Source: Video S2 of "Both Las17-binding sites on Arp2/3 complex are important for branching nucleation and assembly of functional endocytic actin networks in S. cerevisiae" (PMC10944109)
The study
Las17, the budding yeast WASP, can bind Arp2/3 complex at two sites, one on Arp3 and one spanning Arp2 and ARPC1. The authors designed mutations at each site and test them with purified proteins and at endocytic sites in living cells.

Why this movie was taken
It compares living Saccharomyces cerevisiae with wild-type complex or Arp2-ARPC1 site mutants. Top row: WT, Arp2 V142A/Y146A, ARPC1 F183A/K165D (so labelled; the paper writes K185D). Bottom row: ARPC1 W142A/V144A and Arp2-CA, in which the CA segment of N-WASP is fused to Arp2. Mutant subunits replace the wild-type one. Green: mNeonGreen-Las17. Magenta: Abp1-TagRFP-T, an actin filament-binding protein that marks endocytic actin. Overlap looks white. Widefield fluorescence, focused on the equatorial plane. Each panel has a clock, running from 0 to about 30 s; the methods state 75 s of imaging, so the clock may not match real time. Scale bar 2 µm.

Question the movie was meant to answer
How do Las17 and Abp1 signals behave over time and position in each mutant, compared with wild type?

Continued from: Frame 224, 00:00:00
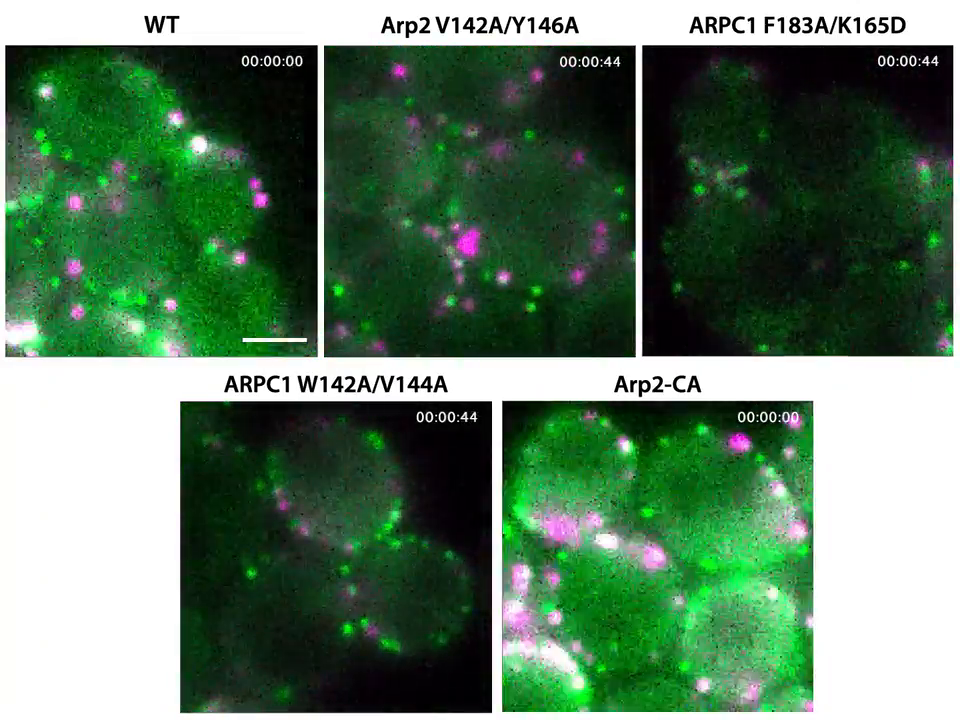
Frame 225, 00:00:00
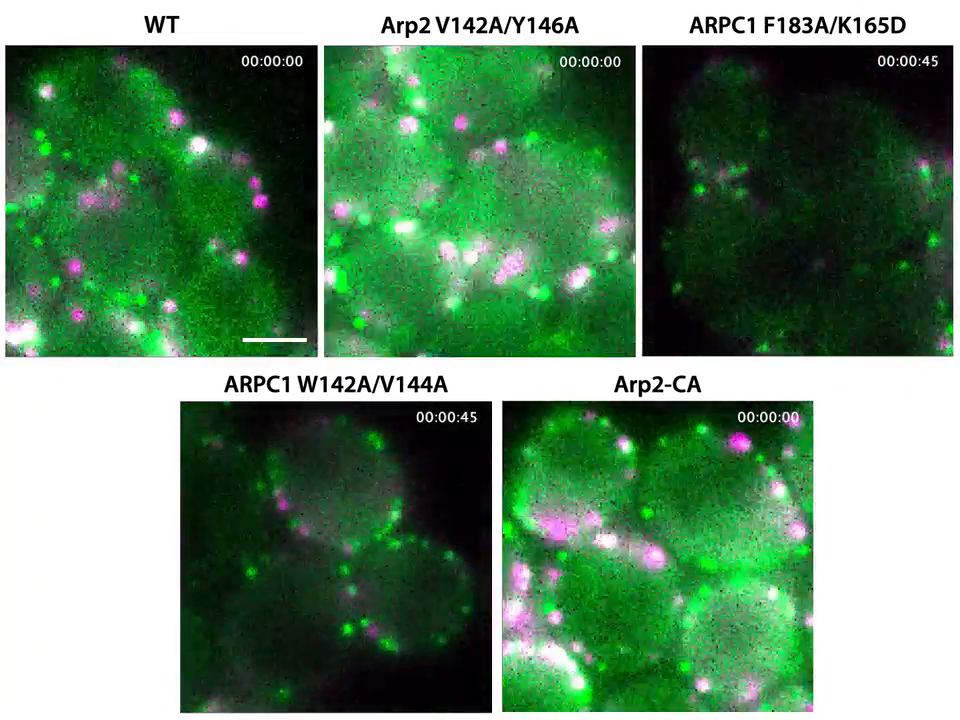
The Arp2 V142A/Y146A cells have not launched a burst of endocytosis: their recording has now looped to its start, so the brighter cytoplasm and the loss of the large Abp1 mass are replay effects. Both ARPC1 mutants are still finishing their first pass, reaching 45 s with almost no change at their sites.

Comparing start with end, Arp2 V142A/Y146A cells keep Abp1 patches at the lower cell contact, but the bright two-protein sites give way to mostly Abp1 ones. The sites clearly turn over, yet Las17 bleaching may exaggerate that shift, because the cytoplasmic Las17 signal also falls.

In the replayed wild type, an interior Abp1-only patch shifts roughly half a micrometre and dims before the clock advances a second, while edge patches stay put. This fits a released vesicle moving while its actin disassembles, although two patches fading and appearing would look similar.

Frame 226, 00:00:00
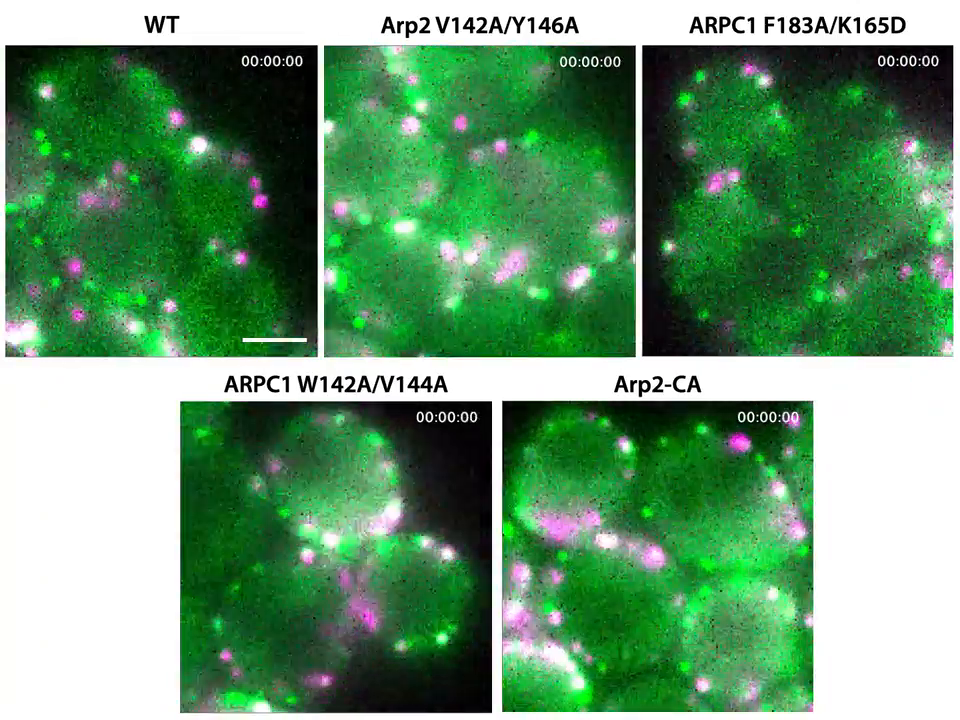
The two ARPC1 mutants have not restarted endocytosis: their recordings have now looped as well, so the sudden brightness of their cytoplasm and actin patches is replay. The other three strains, already restarted, barely change.

The loop lets start and end be compared. In ARPC1 F183A/K165D, the paired Abp1-rich patches at the left cell contact have given way by the end to small Las17 spots with faint Abp1, and most bright sites on the opposite edge have lost much of their Abp1. In ARPC1 W142A/V144A, the broad Abp1 streak between the lower cells has dispersed, and the bright two-protein row beneath the upper cell has been replaced by a few weaker Abp1-rich spots, while many Las17 spots still line the cortex. Neither mutant therefore holds its starting actin permanently, and Las17 keeps marking sites. Those late Las17-only sites could be waiting longer for actin, but bleaching may hide weak Abp1, so they do not by themselves establish an initiation delay.

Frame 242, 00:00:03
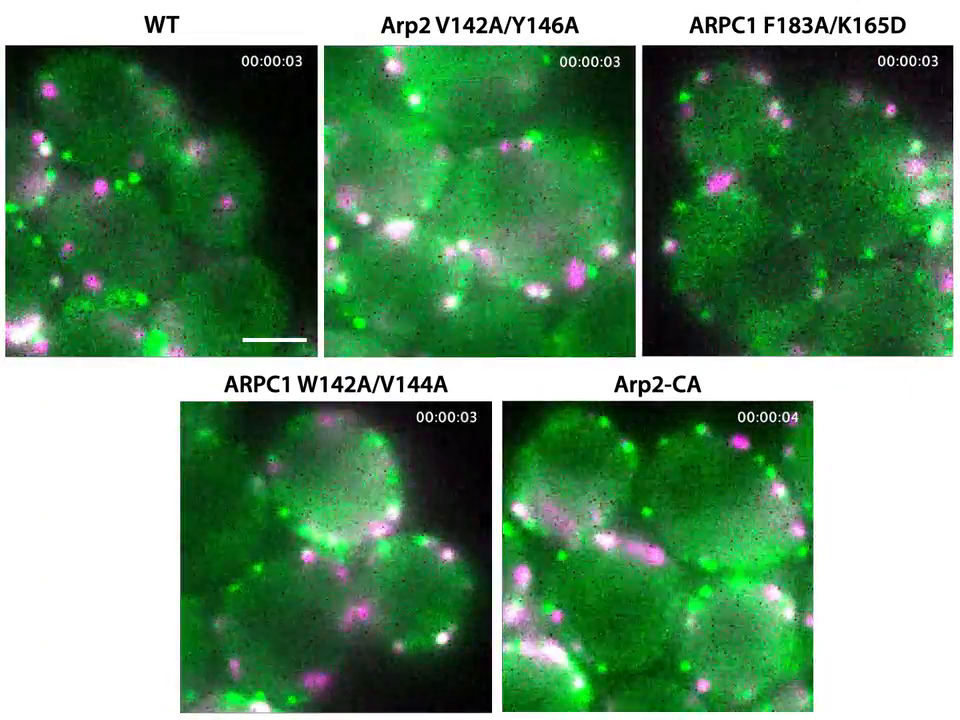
The yeast cells are starting no new round of endocytosis: this is the opening interval replayed, so it adds no independent events but lets me check the first ones.

In the wild-type edge cell, an Abp1 patch leaves the cortex and travels about a micrometre into the cytoplasm within roughly two clock seconds, probably a released vesicle still carrying actin. One of the lower patches also seems to move inward after losing Las17, and the tracks come close enough to swap, so the dim patch still inside the cell at the end could be either. The bright two-protein site nearby instead loses Las17 first and becomes Abp1-rich, then dims almost in place; it may have internalised out of focus.

Over the same stretch, Arp2-CA's outer patches and ARPC1 W142A/V144A's two-protein sites barely move. That fits slower progression, but the replay cannot count as a second observation.

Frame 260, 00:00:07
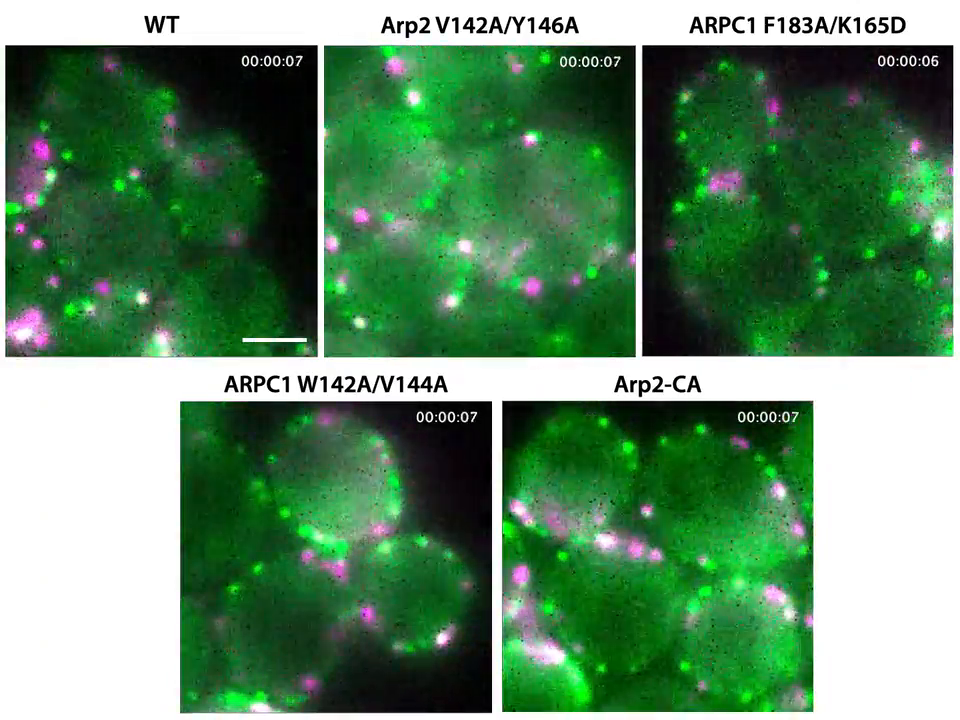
The yeast cells are replaying their first seconds, so these are the same events, but the wild type now sets a useful limit on what I have been calling slow. An Abp1-only patch beside the lower Las17 row stays nearly in place for the whole interval, shifting only a few tenths of a micrometre at the end. A stationary actin patch therefore does not by itself mark a mutant defect; it may be internalising along the viewing axis.

Wild-type Las17 sites also switch on quickly. The right-hand end of the lower row holds steady Las17, then gains Abp1 within about a clock second, and one of the paired sites does so over about two, as expected if a primed site builds branched actin rapidly. Las17 is still there when Abp1 arrives.

Arp2 V142A/Y146A turns a Las17 site at the upper contact to both proteins, and an Arp2-CA Las17-only site near the cell junction gains Abp1. So both complexes start actin, while Arp2-CA's outer two-protein sites and one in ARPC1 W142A/V144A again persist.

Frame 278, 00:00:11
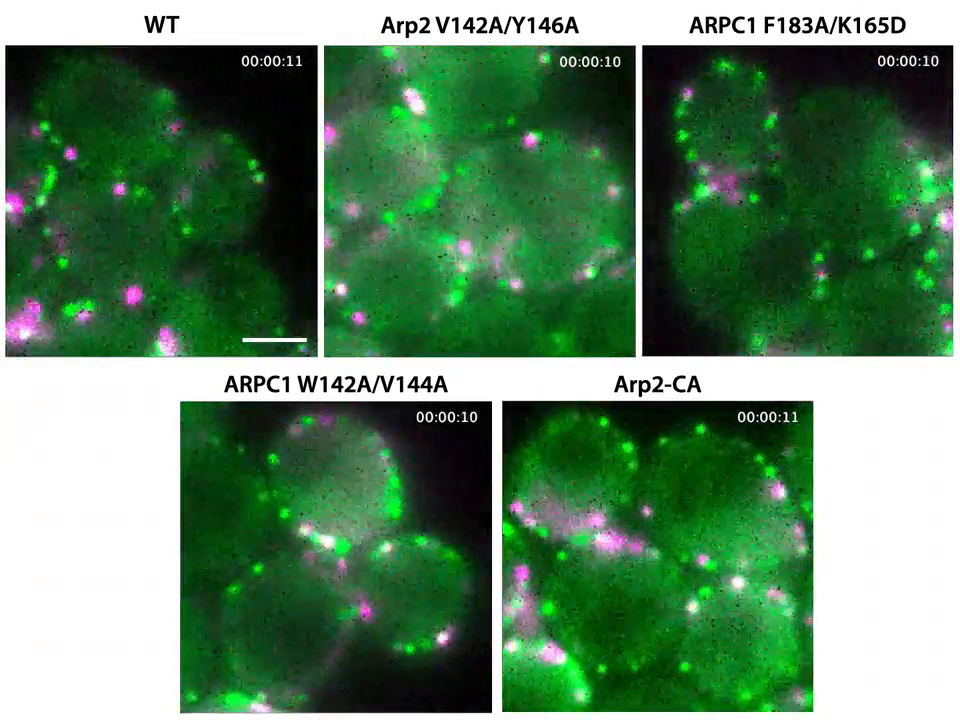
The yeast cells are still replaying, so these are not independent events, but wild-type sites now show how briefly Las17 and actin can overlap. Three Las17 sites, one in the interior pair, one at the lower row's end and one by the left-hand cell contact, each carry both proteins and then become mostly or only Abp1. In the interior site the whole sequence takes roughly two clock seconds, and it begins as its neighbour's Abp1 patch is still fading. The lower site's Abp1 patch shifts about a quarter micrometre as Las17 disappears, consistent with actin moving inward as Las17 leaves or disassembles.

By contrast, outer two-protein sites in ARPC1 W142A/V144A and Arp2-CA hold both proteins throughout, suggesting a slower hand-off there, although replacement by a new round is possible. Initiation continues: Las17 sites beneath the upper W142A/V144A cell and near the Arp2-CA junction gain Abp1. Arp2 V142A/Y146A's streak lengthens and then dims within about three clock seconds, so it is transient.

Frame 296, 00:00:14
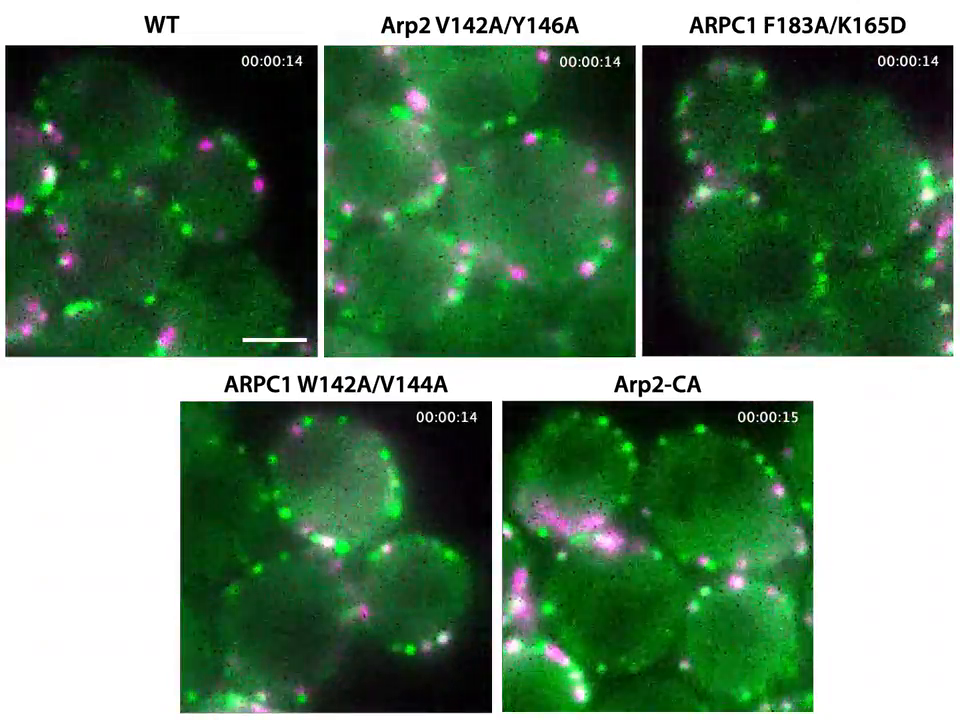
The yeast cells are still replaying earlier events, but the wild type now shows that an elongated Las17 structure can hold several independently timed sites. At the left cell contact, Abp1 occupies the lower end first, then joins Las17 in the upper part as the lower signal fades. Actin is therefore probably triggered site by site rather than across the whole cluster, while the lower row of Las17 stays actin-free.

In the edge cell, a Las17 site passes through the two-protein state to Abp1-only in about three clock seconds beside an unchanged Las17 neighbour. Another Abp1 patch appears there abruptly without a visible Las17 stage, probably moving into focus. The older interior and lower patches fade.

Arp2-CA's two-protein site at the cell junction gains more Abp1 but keeps its Las17 almost unchanged for the whole interval, so its hand-off is slow; just beside it, another site loses most of its Abp1 while its Las17 stays in place, as if actin cleared without carrying the site inward. In ARPC1 W142A/V144A, the two-protein row beneath the upper cell persists. Arp2 V142A/Y146A keeps adding Abp1 to edge sites, and ARPC1 F183A/K165D disperses its large patch.

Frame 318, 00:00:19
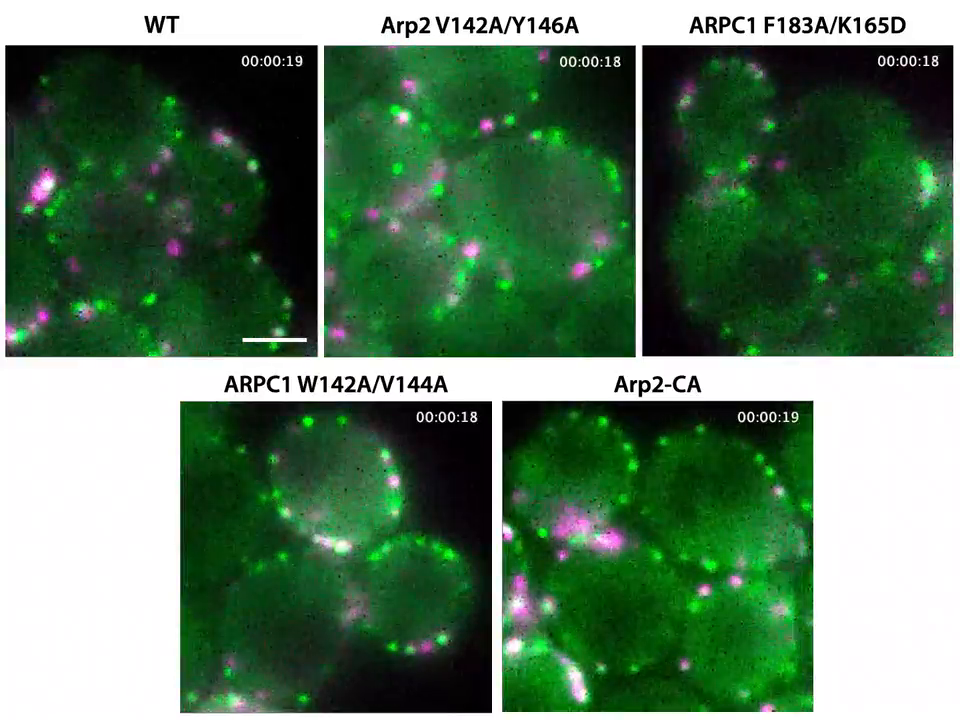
The yeast cells are still replaying earlier events, but wild-type sites now show that Las17 and actin can also overlap for longer. The site at the top of the edge cell and the elongated lower row both gain Abp1 gradually and keep both proteins for about three clock seconds or more; such a cluster may contain several sites firing in turn. At the left cell contact, the two-protein cluster becomes mostly Abp1, with Las17 remaining at one end, consistent with actin separating from Las17. The Las17-only neighbour in the edge cell waits until the interval's end before gaining Abp1.

In ARPC1 W142A/V144A, the Las17-rich end of the row beneath the upper cell also acquires Abp1, so its apparent persistence probably includes new initiation. Arp2-CA's lower-left patches join into a two-protein band, yet one junction site becomes mostly Abp1 about three to four clock seconds after actin starts there, showing uneven progression.

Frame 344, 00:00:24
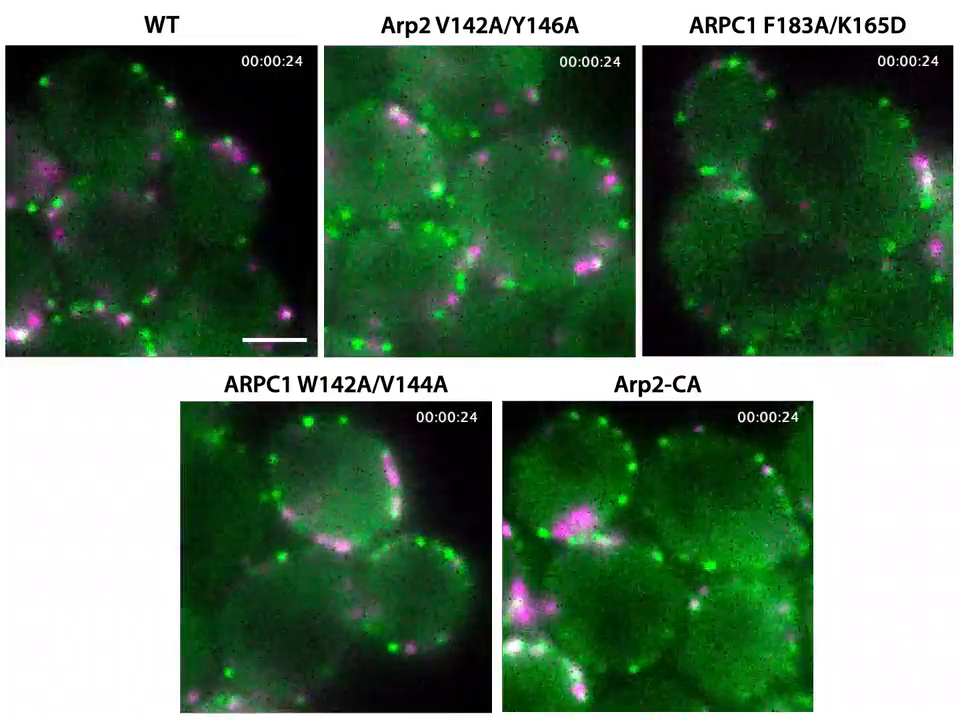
The yeast cells are still replaying earlier events, but wild-type sites now show Las17 leaving well before actin is cleared. Down the lower cell's edge, two sites lose Las17 within about two clock seconds and stay Abp1-only for two to three more before fading; their Las17 neighbour then gains Abp1. The top two edge-cell sites follow the same order. At the left contact, the large Abp1 patch shrinks and turns diffuse beside Las17, as expected for disassembling actin, although several sites may be blurred there.

In ARPC1 W142A/V144A, the row beneath the upper cell loses about half of its Las17 while Abp1 stays along the cortex, so the hand-off proceeds without visible internalisation. The ARPC1 F183A/K165D far-edge cluster again becomes Abp1-rich at one end while Las17 remains at the other.

Arp2-CA clears one junction patch, and a Las17 site nearby gains Abp1. That Las17 has stayed in place since an earlier Abp1 patch cleared from it at about 16 s, so one site may be building actin twice, unless two sites overlap. The lower-left band still carries both proteins over much of its length, with an Abp1-rich end.

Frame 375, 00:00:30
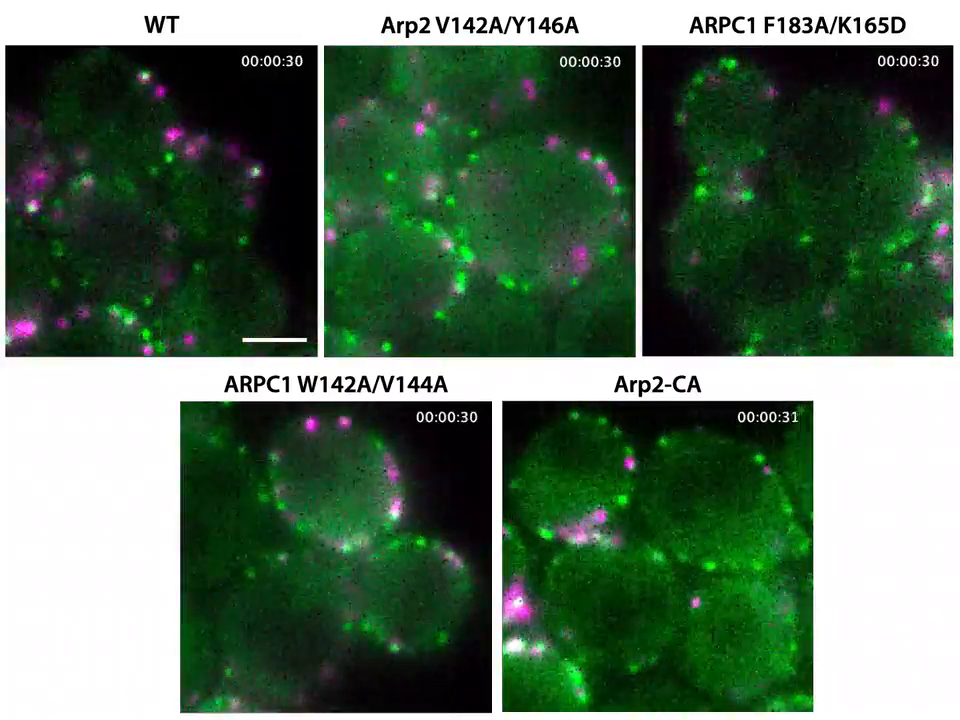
The yeast cells are still replaying earlier events, but this stretch allows a direct timing comparison. In wild type, a Las17-only site beside the edge cell waits about two clock seconds, gains Abp1 abruptly, holds both proteins, and is mostly Abp1 roughly two to three seconds later. The left ARPC1 W142A/V144A pole site gains Abp1 about two seconds before the right, so the pair is probably triggered site by site, but it holds both proteins for about four and a half seconds, nearly twice as long; the right site gains Abp1 only gradually. Neither patch moves off the cortex. This supports slower progression in that mutant, though one pair of sites is thin evidence.

The wild-type Abp1 patch at the lower cell's edge shifts inward about half a micrometre as it fades. A separate patch, brightening farther inside without a visible Las17 stage, probably came into focus there and should not be read as the same vesicle.

In Arp2-CA, one upper-cell site passes from Las17 to mostly Abp1, and the junction site loses Las17 in place. In ARPC1 F183A/K165D, the bright Las17 bars at the contact gain weak Abp1 and break up.

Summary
Budding yeast cells take up membrane at many small cortical sites. Las17 gathers first and helps Arp2/3 complex build branched actin, reported by Abp1; in other work this actin drives the membrane inward. The first pass runs from 0 to about 45 s on the clock; later frames replay it. If one pass is the stated 75 s, a clock second is about 1.7 real seconds. Wild-type sites repeatedly went from Las17-only to both proteins to Abp1-only, then faded: neighbours fired separately at 6–13 s, a row at the colony edge took turns near 23 s, and near 29 s a patch moved half a micrometre inward while dimming. All four mutants also started and cleared actin, but ARPC1 W142A/V144A and Arp2-CA did so slowly: W142A/V144A pole sites waited 13–15 clock seconds for actin and kept it about 8.5, and isolated Arp2-CA sites kept it about 9–13. Cells dimmed throughout, probably from bleaching.

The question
The movie answers in part. Every mutant keeps the order Las17 then Abp1, so none abolishes endocytic actin. Tracked over the first pass, median Las17 lifetime was about 10 clock seconds in wild type and ARPC1 F183A/K165D, 16 in Arp2 V142A/Y146A, and 19–20 or more in W142A/V144A and Arp2-CA, where many sites outlasted the recording. Median Abp1 lifetime was about 5 in wild type, 6 in V142A/Y146A and F183A/K165D, 8 in W142A/V144A and 10 in Arp2-CA. About half of wild-type Abp1 patches moved more than 0.2 µm, against about a quarter in W142A/V144A and Arp2-CA. A second wild-type recording from the same study gave the wild-type values, and bleaching would shorten rather than lengthen tracks. W142A/V144A and Arp2-CA therefore look clearly impaired in starting actin and internalising, V142A/Y146A mainly in Las17 dwell, and F183A/K165D least. Each strain is one field of a few cells, with crowded contacts, so the order is provisional.

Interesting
Adjacent Las17 sites, even inside one elongated cluster (wild type, 10–14 s), gain Abp1 at different times. In other work actin starts once Las17 and its partner Vrp1 reach a threshold at a site [PMC5559269], which could explain this. I am sure of the asynchrony, not its cause; comparing Las17 level at Abp1 onset in wild type and mutants would test whether weaker Las17 binding raises that threshold.

W142A/V144A pole patches (25–36 s) assemble and clear actin while moving less than 0.1 µm. Actin could be too weak or poorly coupled to bend the membrane, or movement could be out of focus. Confidence is moderate; tracking Sla1 with Abp1 in side view, or correlative electron microscopy, could decide.

In Arp2-CA, one Las17 spot near the cell junction stays in place while Abp1 comes (10–16 s), goes, and returns (23–34 s). A failed attempt followed by a second would fit, but so would two unresolved sites. Confidence is low; super-resolution imaging with a coat marker would separate these.

